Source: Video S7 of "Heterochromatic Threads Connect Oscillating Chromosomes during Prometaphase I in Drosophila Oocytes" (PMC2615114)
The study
The authors use live and fixed imaging of Drosophila melanogaster oocytes to study how homologous chromosomes that have not recombined (achiasmate), and so are not held together by chiasmata, behave on the meiosis I spindle before metaphase arrest.

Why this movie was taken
It is one of a set of live recordings of mid-prometaphase oocytes from FM7/X females. The FM7 balancer suppresses X recombination, so the two X chromosomes are achiasmate; the small 4th chromosomes always are, while the major autosomes are normally chiasmate. Oocytes (about stage 13) were dissected into halocarbon oil and injected with OliGreen (DNA, green) and rhodamine-conjugated tubulin (spindle microtubules, red); overlap looks yellow. Single panel, confocal; each frame is a maximum projection of 10 planes 1 µm apart, about 40 s between frames, at 23–24°C. Printed clock: 0.00 to 40.67 min. No scale bar is visible in the frames supplied.

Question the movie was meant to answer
Where do the chromosomes lie on the spindle, relative to each other and to its midzone, and do their positions change with time?

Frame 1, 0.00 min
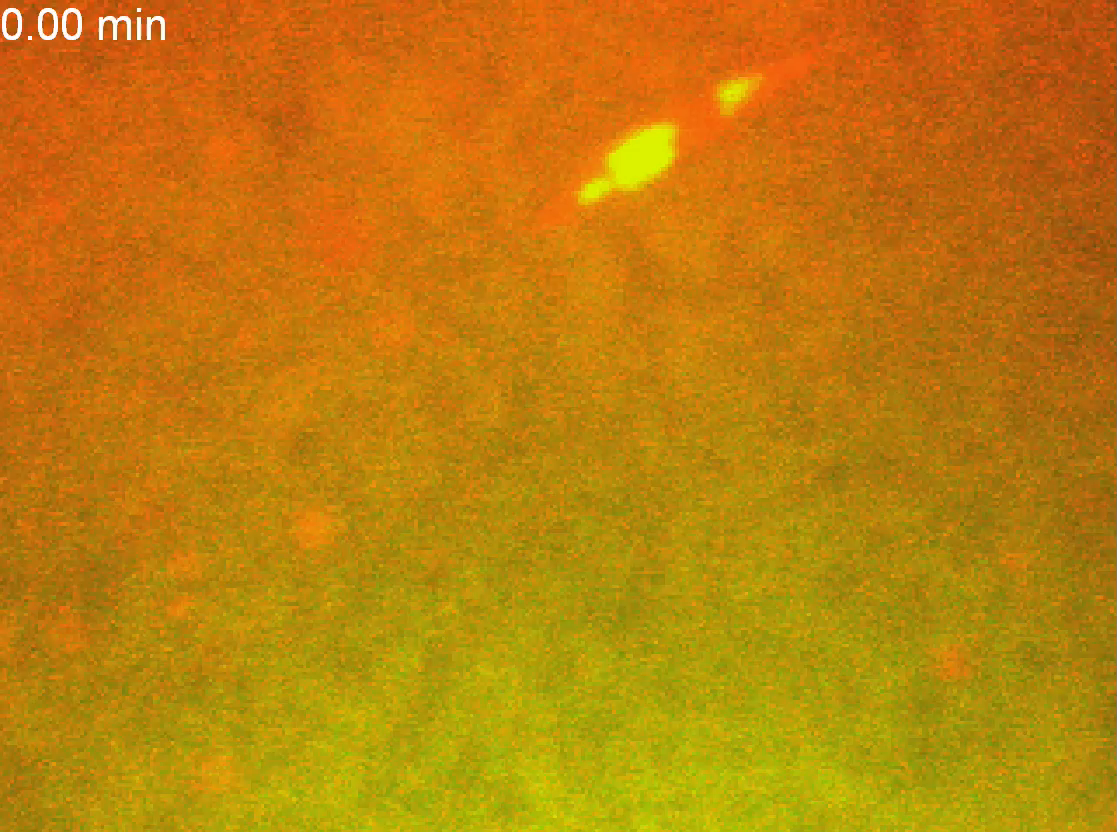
The Drosophila oocyte is in prometaphase I, with a bipolar spindle already built and its chromosomes spread along the axis rather than gathered into one mass. This spindle forms without centrosomes: after the nuclear envelope breaks down, microtubules assemble around the chromatin, and motors such as Ncd, a kinesin-14, bundle them into tapered poles. Rhodamine-tubulin shows that shape faintly here, as a thin spindle narrowing at both ends against a high background of cytoplasmic tubulin.

Chiasmata normally hold homologs together, so that pulling toward opposite poles creates tension and balances each bivalent at the midzone. The FM7/X pair and the 4ths lack that link. Other work shows that they rely on pairing of their heterochromatin and on the chromokinesin Nod, which pushes chromosomes away from the poles.

OliGreen marks one large mass, probably mostly the chiasmate autosomes, lying somewhat nearer one pole. A small body almost touches its poleward side, while another stands well clear of it in the opposite half-spindle. The two are similar in size, each roughly a fifth of the area of the mass, which is far too much DNA for a tiny 4th. They are therefore probably the two achiasmate Xs, one in each half-spindle, although OliGreen cannot identify a chromosome. One frame also cannot show whether they are leaving the main mass, returning or holding position; the recording will test that.

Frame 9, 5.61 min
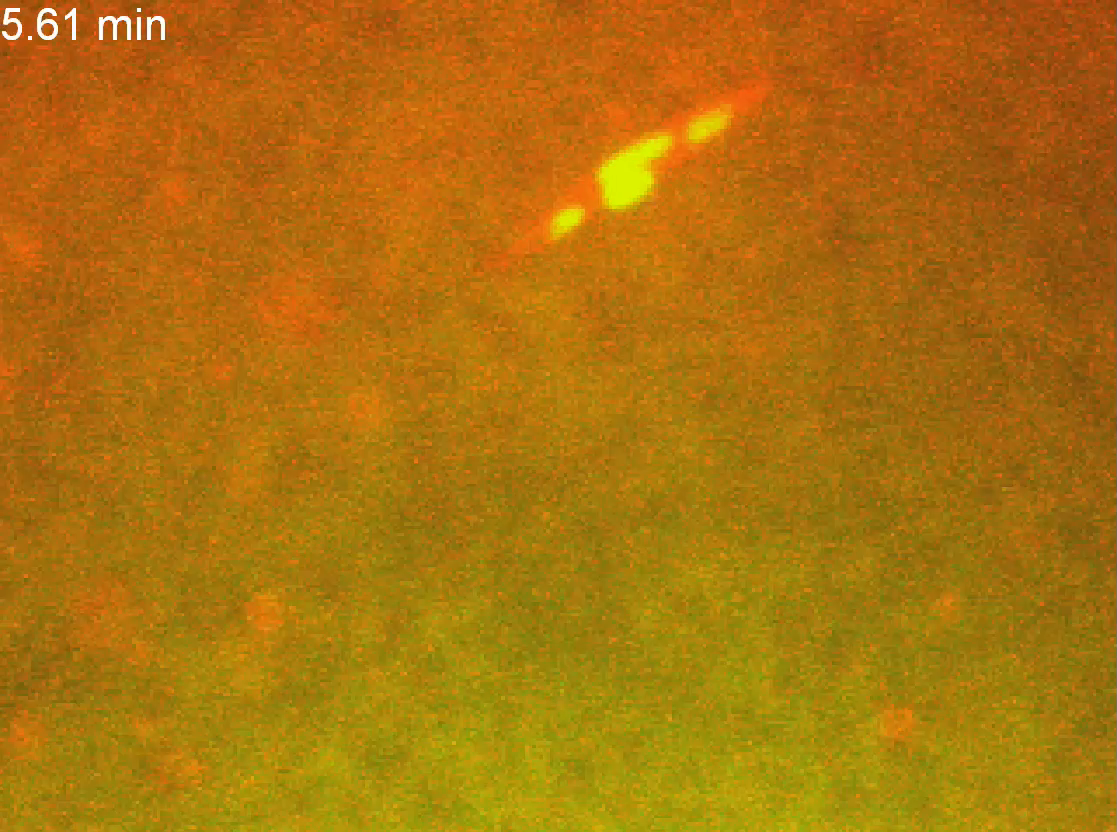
Chromosomes are changing position on an intact spindle, which keeps its bipolar shape and roughly its length while the oocyte contents drift. The small body that almost touched the main mass pulls clear of it within about two minutes, then holds a visible gap. The opposite outlier draws somewhat closer to the mass, so the two now flank it more evenly, and the mass sits nearer the midzone. Because the distance between the outliers ends about where it began, part of this may be the mass recentring between them.

These shifts probably reflect changing balances between kinetochore-microtubule forces toward the poles and Nod-driven ejection away from them; achiasmate partners have no chiasma to oppose separation. If the outliers are partners, heterochromatin threads, which other work describes, could still link them, but OliGreen shows none here.

The mass also changes shape, ending with a lobe reaching toward the nearing outlier. This could be a chromosome shifting within it, or rotation seen in projection.

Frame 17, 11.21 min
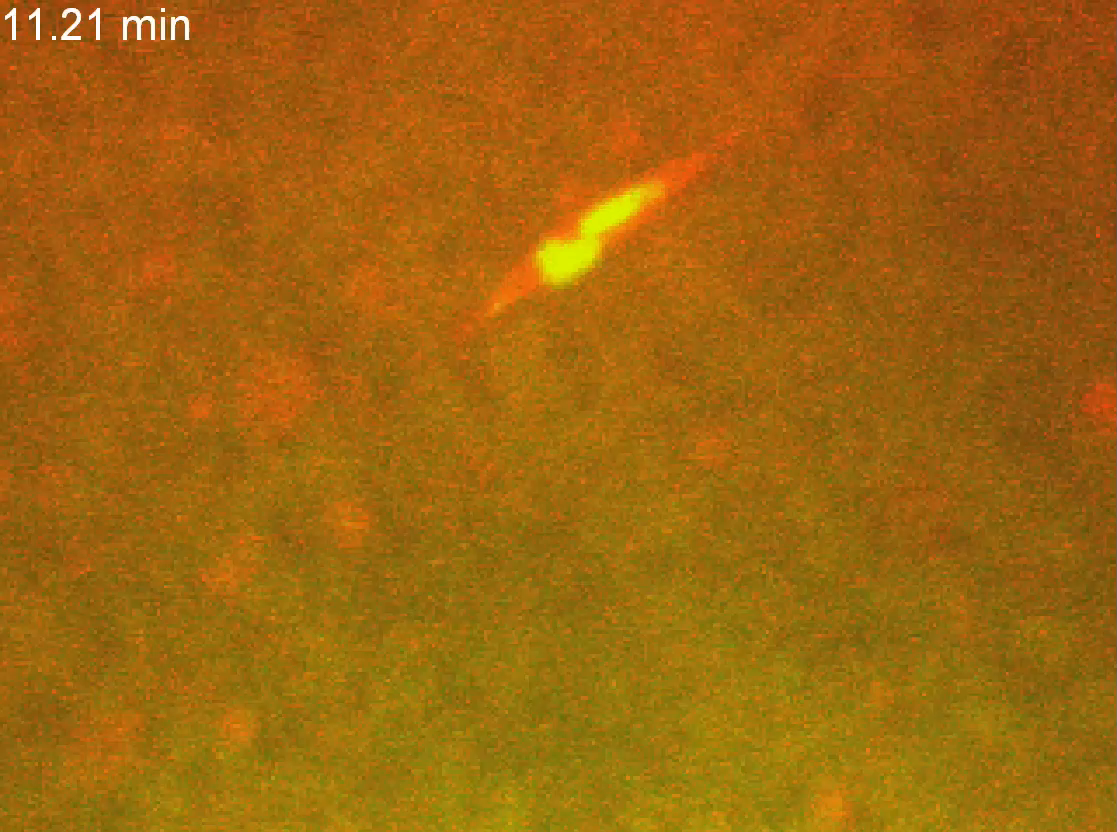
The outlying chromosomes move back to the main mass, so their separation from it was reversible. The outlier already approaching closes its gap first, forming a continuous arm with the mass by about 7.7 min. The small body that had earlier pulled clear then reverses, touches the mass at about 8.4 min and is only a bulge on it by 9.1 min. The spindle keeps roughly its length while these bodies occupy about a third less of it, so this is inward movement rather than spindle shortening or simple recentring of the mass.

Other work describes such a separate-and-rejoin cycle for achiasmate partners linked by heterochromatin threads [PMC4321026], though none are visible here. Nod-driven ejection could help, but is probably not strictly needed: in a nod-mutant oocyte filmed for the same study, outlying chromosomes also return and cross the spindle. The staggered arrivals suggest that each outlier responds partly to its local forces.

As the second body starts inward, a far smaller OliGreen speck appears just poleward of it at 6.3 min. It stays in that half-spindle while the larger body leaves, and stands clear of the chromosomes at 11.2 min. It is probably an achiasmate 4th, previously hidden against the larger body or too dim to see.

The main chromosomes end as a rounded body joined to an elongated one, not yet one compact mass. Contact in projection cannot show whether homologs have rejoined or merely lie alongside the autosomes.

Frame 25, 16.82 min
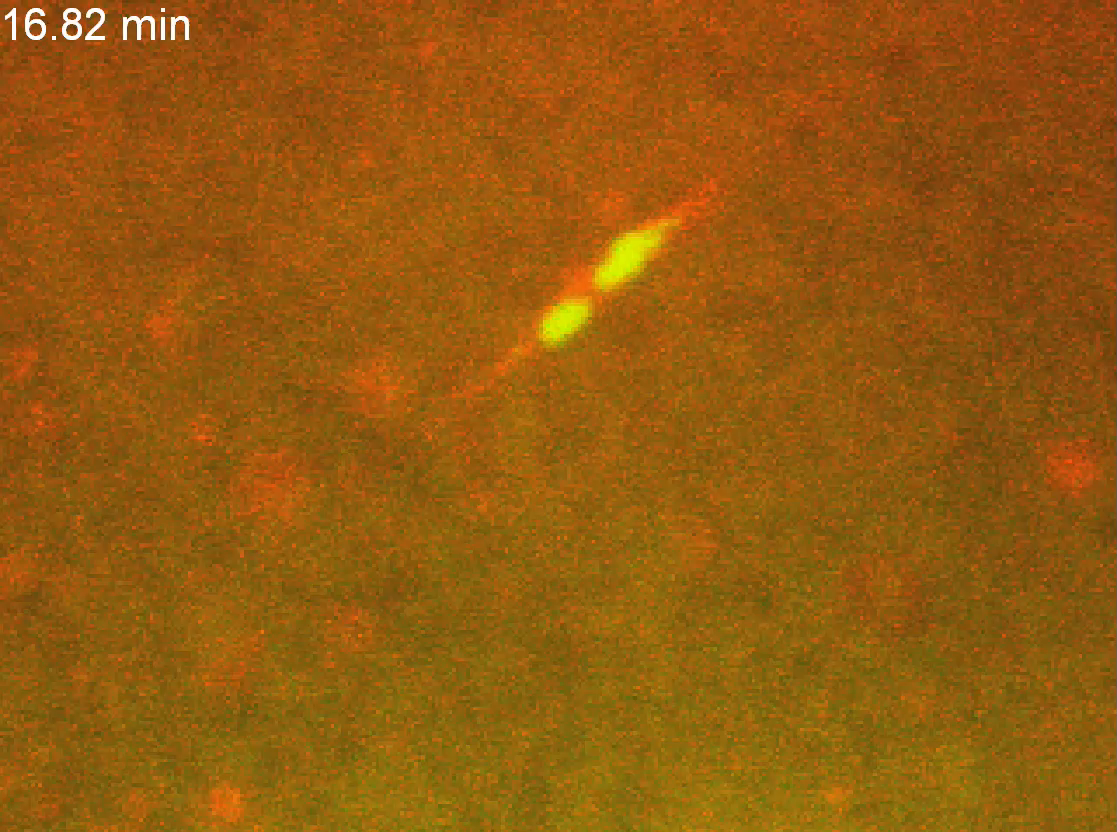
The chromosomes first compact, then separate again, so rejoining was temporary and did not produce a stable metaphase arrangement. The rounded and elongated bodies merge into one short mass by about 14.0 min. A constriction appears by 14.7 min, narrows to a neck by 16.1 min, and by 16.8 min two bodies lie apart with tubulin continuous between them. Because the spindle stays bipolar and does not clearly lengthen, this looks like chromosomes moving along it rather than anaphase.

Both bodies are sizeable, holding roughly two-fifths and three-fifths of the OliGreen-marked area, so this is not just a tiny 4th leaving the group. It weakens the earlier suggestion that most autosomes sit in one cohesive mass: the two autosomal bivalents may have parted, or the Xs may have moved with one of them. The larger body is lobed during the split and tapers toward its nearer pole, so it may hold several chromosomes lying end to end, or one being stretched poleward. Heterochromatin threads could still span the gap, but OliGreen resolves none.

The faint speck, the probable 4th, stays poleward of the compacting chromosomes. Its gap narrows after 14.7 min, mainly as the smaller of the two bodies moves out toward it.

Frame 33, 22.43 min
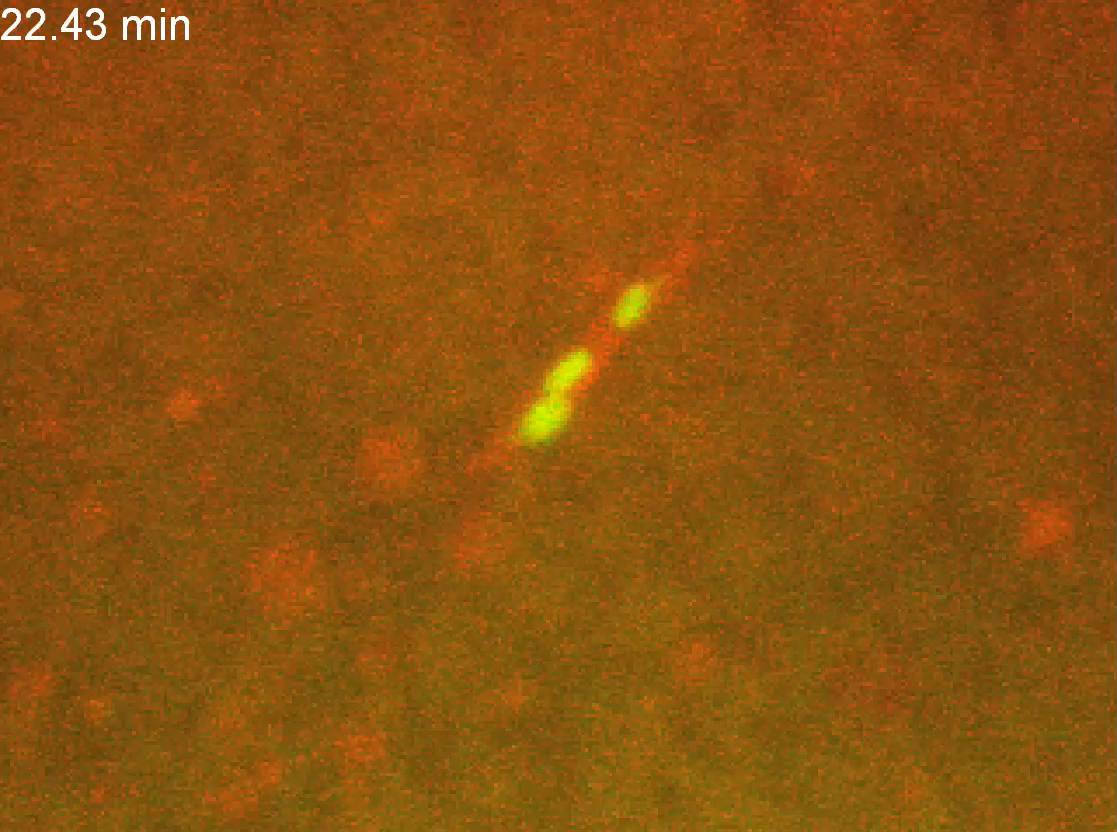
The chromosomes regroup along the spindle: a middle body leaves one neighbour and joins the other. At 17.5 min the larger body divides into two, so it held separate chromosomes lying end to end. By 18.9 min the inner piece has closed the short gap, about 6% of spindle length, to the body in the opposite half-spindle. The outer piece meanwhile moves poleward and is left alone.

The two outermost bodies spread until about 19.6 min. All three then largely hold position, apart from a brief loosening between the touching pair near 20.3 min. The spindle keeps roughly its length, so this is again movement along it rather than anaphase.

The lone body holds about a quarter of the OliGreen signal, nearly twice the share of either small outlier at the start. It is therefore probably more than one X: both Xs together on one side is a good fit, and other work has found achiasmate partners sharing a half-spindle [PMC2631148]. The other two would then be the autosomal bivalents. Brightness in projection is only a rough guide to DNA content, so this is a guess.

The probable 4th remains as a speck just poleward of the largest body until about 20.3 min, then cannot be told from that body's edge.

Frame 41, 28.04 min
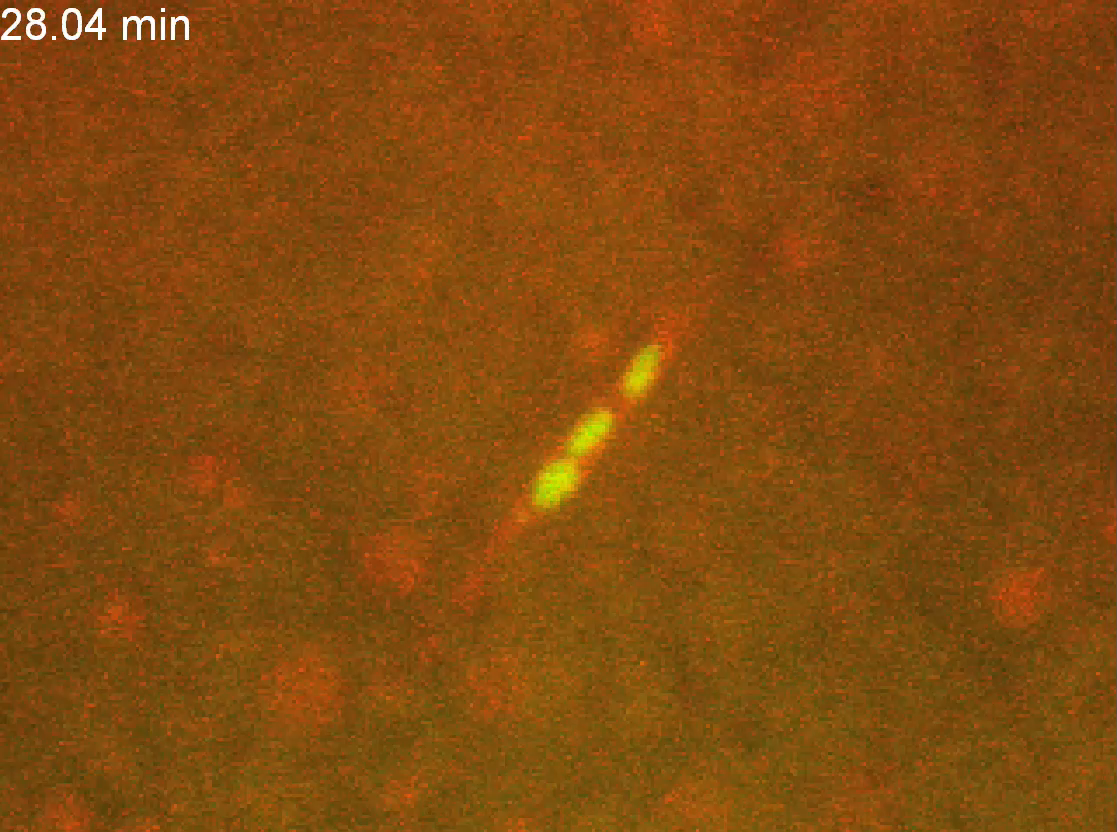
The chromosomes have settled into a slower phase, but they still shift back and forth. Until about 25 min the touching pair draws slightly closer, and by 25.9 min the lone body has moved somewhat inward, so the outer two are about a tenth nearer each other. By 27.3 min the lone body is back out at nearly its earlier distance. Over the same time the middle one parts from its neighbour, leaving a narrow gap that persists and three more evenly spaced bodies along the spindle.

The middle body's parting is slower than its earlier crossing, though similar in size. It shows that contact with its neighbour was not a lasting attachment, although threads too thin for OliGreen could still link them. Kinetochore-microtubule forces probably drive such shifts: in other oocytes lateral attachments are enough for prometaphase movement [PMC4608789]. The lone body's small excursion could partly be spindle tilt.

The speck that is probably a 4th reappears just poleward of the largest body by 25.2 min and stays there. Tubulin also becomes visible farther beyond that body, toward its pole. That half-spindle may be gaining microtubules, or simply tilting into the imaged depth, so growth is not established.

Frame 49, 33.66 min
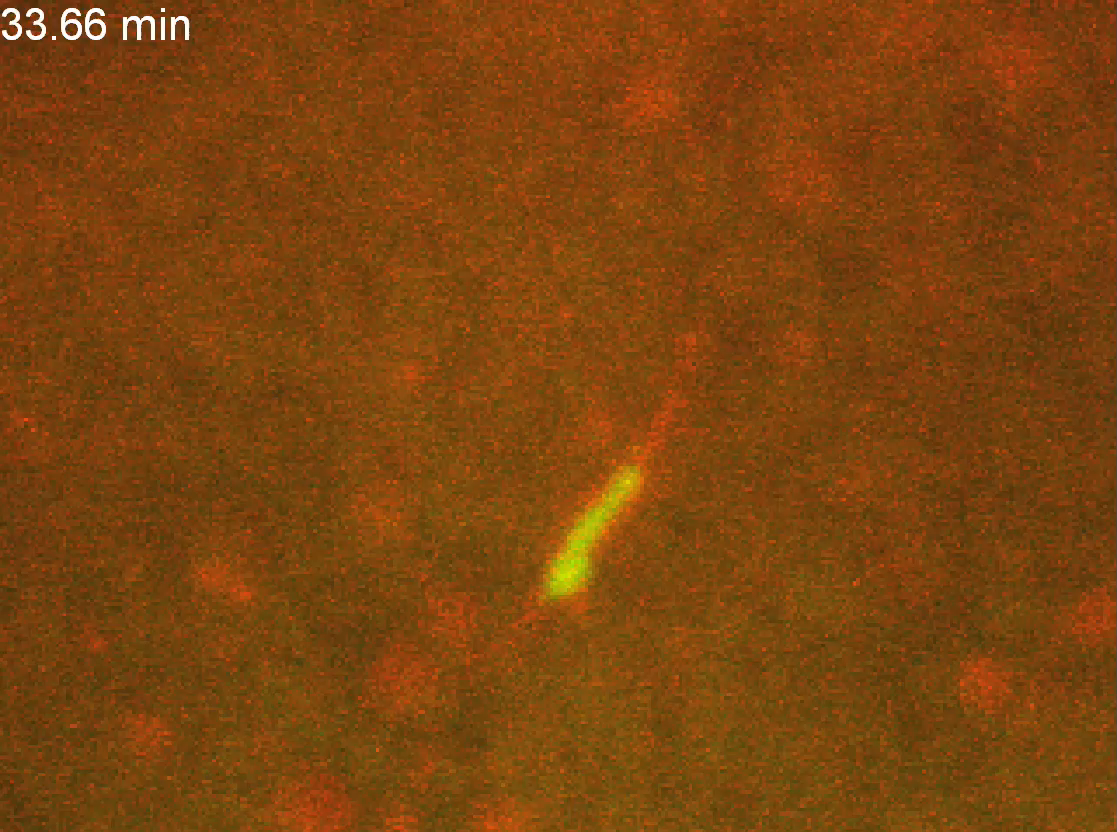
The chromosomes draw back together for a second time, so the lone body's long stay near its pole was also reversible. It does most of the moving: it closes on the middle body within about two minutes, touching it by 30.2 min, while the other pair keeps its spacing. The narrow gap within that pair then closes too, and by about 31.6 min all three form a continuous chain. A constriction beside the returned body deepens briefly at 32.3 to 33.0 min without a clear gap, and overall length changes little.

Bare spindle now extends beyond the returned body toward its pole, as expected if it moved inward along a spindle of roughly constant length. Weaker poleward pulling, Nod-driven ejection or a shortening, unseen heterochromatin thread could each have caused the move, and nothing here separates them. If this body holds both Xs, they returned together.

The probable 4th stays as a speck poleward of the largest body until about 31.6 min, then is lost, either against that body or out of focus.

The chain remains elongated, with the largest body at one end, so this is not yet a compact metaphase mass. Tubulin toward that body's pole has faded again, favouring tilt or focus over the microtubule gain considered earlier.

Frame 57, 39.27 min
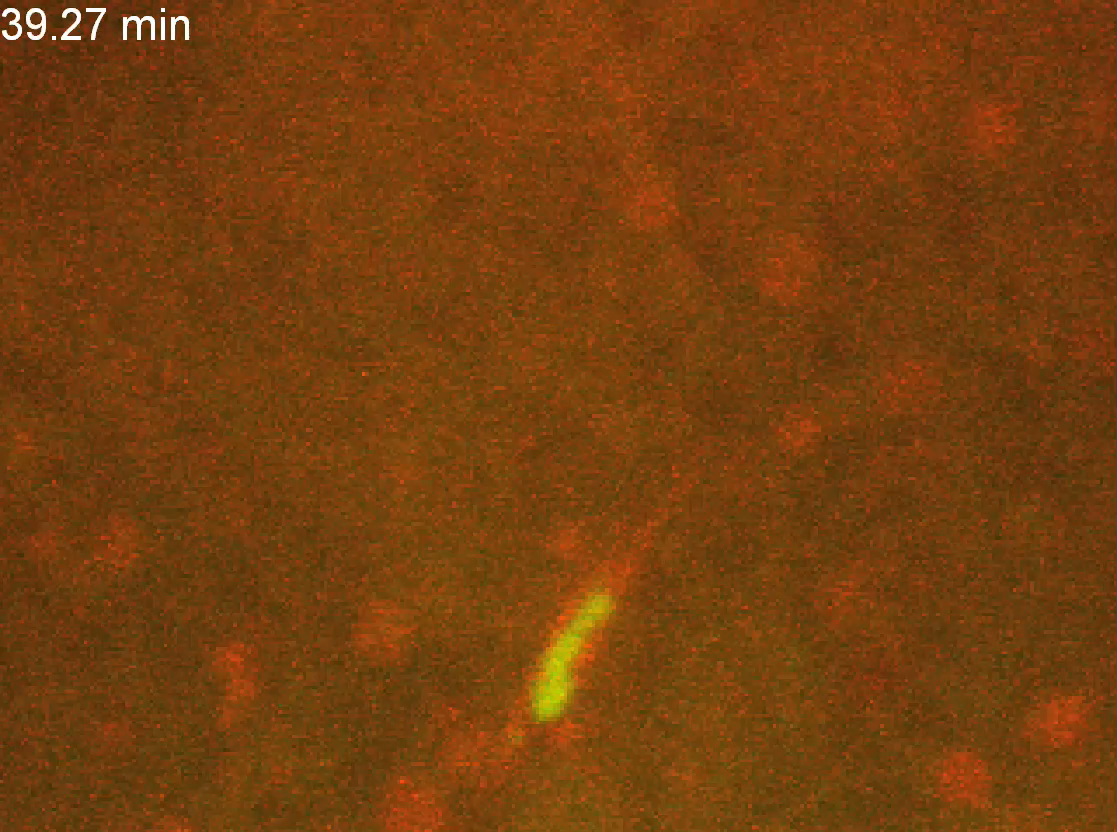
The chromosomes hold together as one chain along the spindle for the whole interval, so this second gathering has lasted longer than the first, which split soon after compacting. The chain shortens only slightly, by less than a tenth, which tilt could explain. The body that last returned stays marked off by a constriction until about 37.9 min. By 38.6 min the boundaries soften, and the OliGreen-marked chromosomes form a smoother, gently curved rod. Nearby cytoplasmic granules drift with the spindle, so its displacement is not chromosome movement.

The forces on the chromosomes are probably now closer to balance, although overlapping neighbours could hide small exchanges. The chain is still elongated, so the oocyte has not clearly reached a compact metaphase arrangement.

The faint speck returns just poleward of the largest body at 35.8 min and is clearest from 37.9 min. It lies on the same side as the speck seen repeatedly since 6.3 min, so it is probably the same achiasmate 4th coming back into view, or moving a little away from the chain, rather than a new departure. In other oocytes the 4ths are frequently out on the spindle in prometaphase [PMC7202005].

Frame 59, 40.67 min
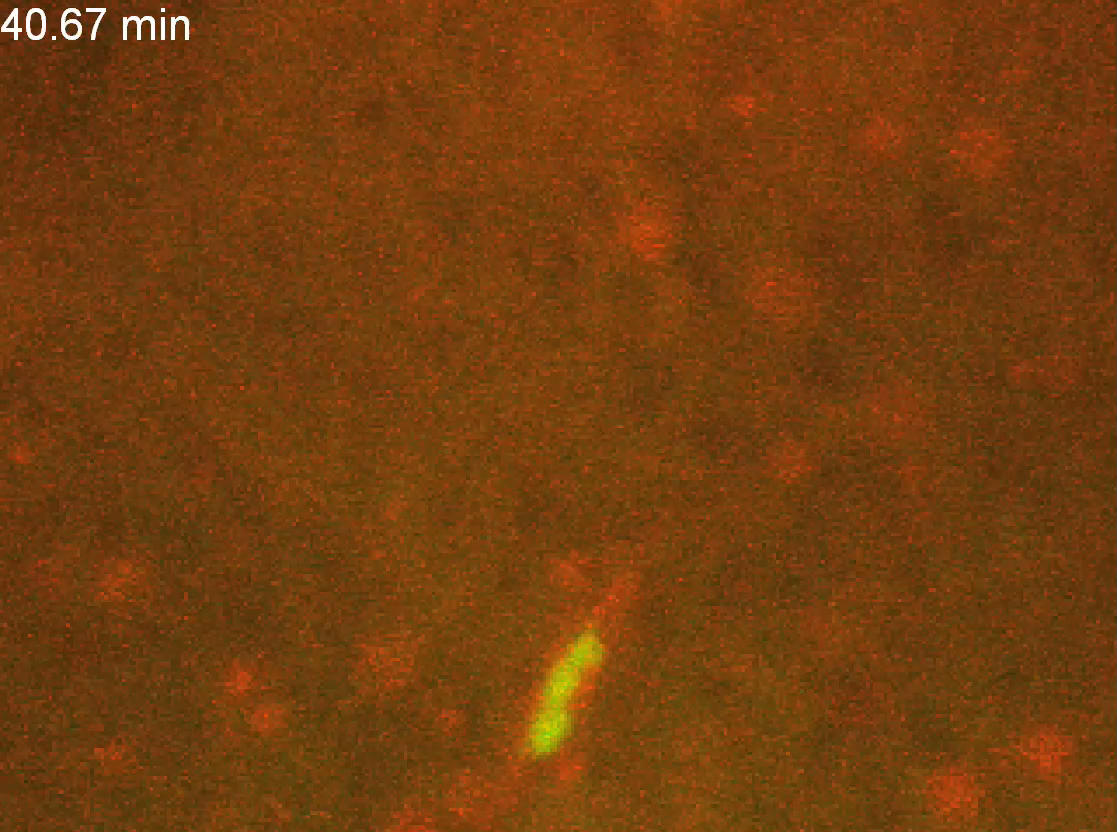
The chromosomes stay joined as a chain to the end of the recording, about nine minutes after their second gathering, on a spindle that still looks bipolar as far as it remains in view. The chain is at most slightly shorter, within what tilt could produce. Shallow constrictions again mark bodies within it, most clearly beside the largest one, so the smoother rod seen before was probably overlap rather than lasting fusion into one mass.

The speck poleward of the largest body is still present at 40.0 min but not in the last frame. A single absence cannot show that this probable 4th has joined the chain, because it has dropped out of view and returned before.

Over the whole movie, the larger chromosomes gathered twice and separated in between without anaphase, so their prometaphase positions are dynamic. Poleward pulling must be opposed by something that brings them back, perhaps unseen heterochromatin links, with Nod-driven ejection possibly helping. The final chain may be approaching metaphase, when other work finds all chromosomes congressed to a single mass [PMC4321026], but it is not compact. The achiasmate Xs remain unidentified except by their likely DNA content.

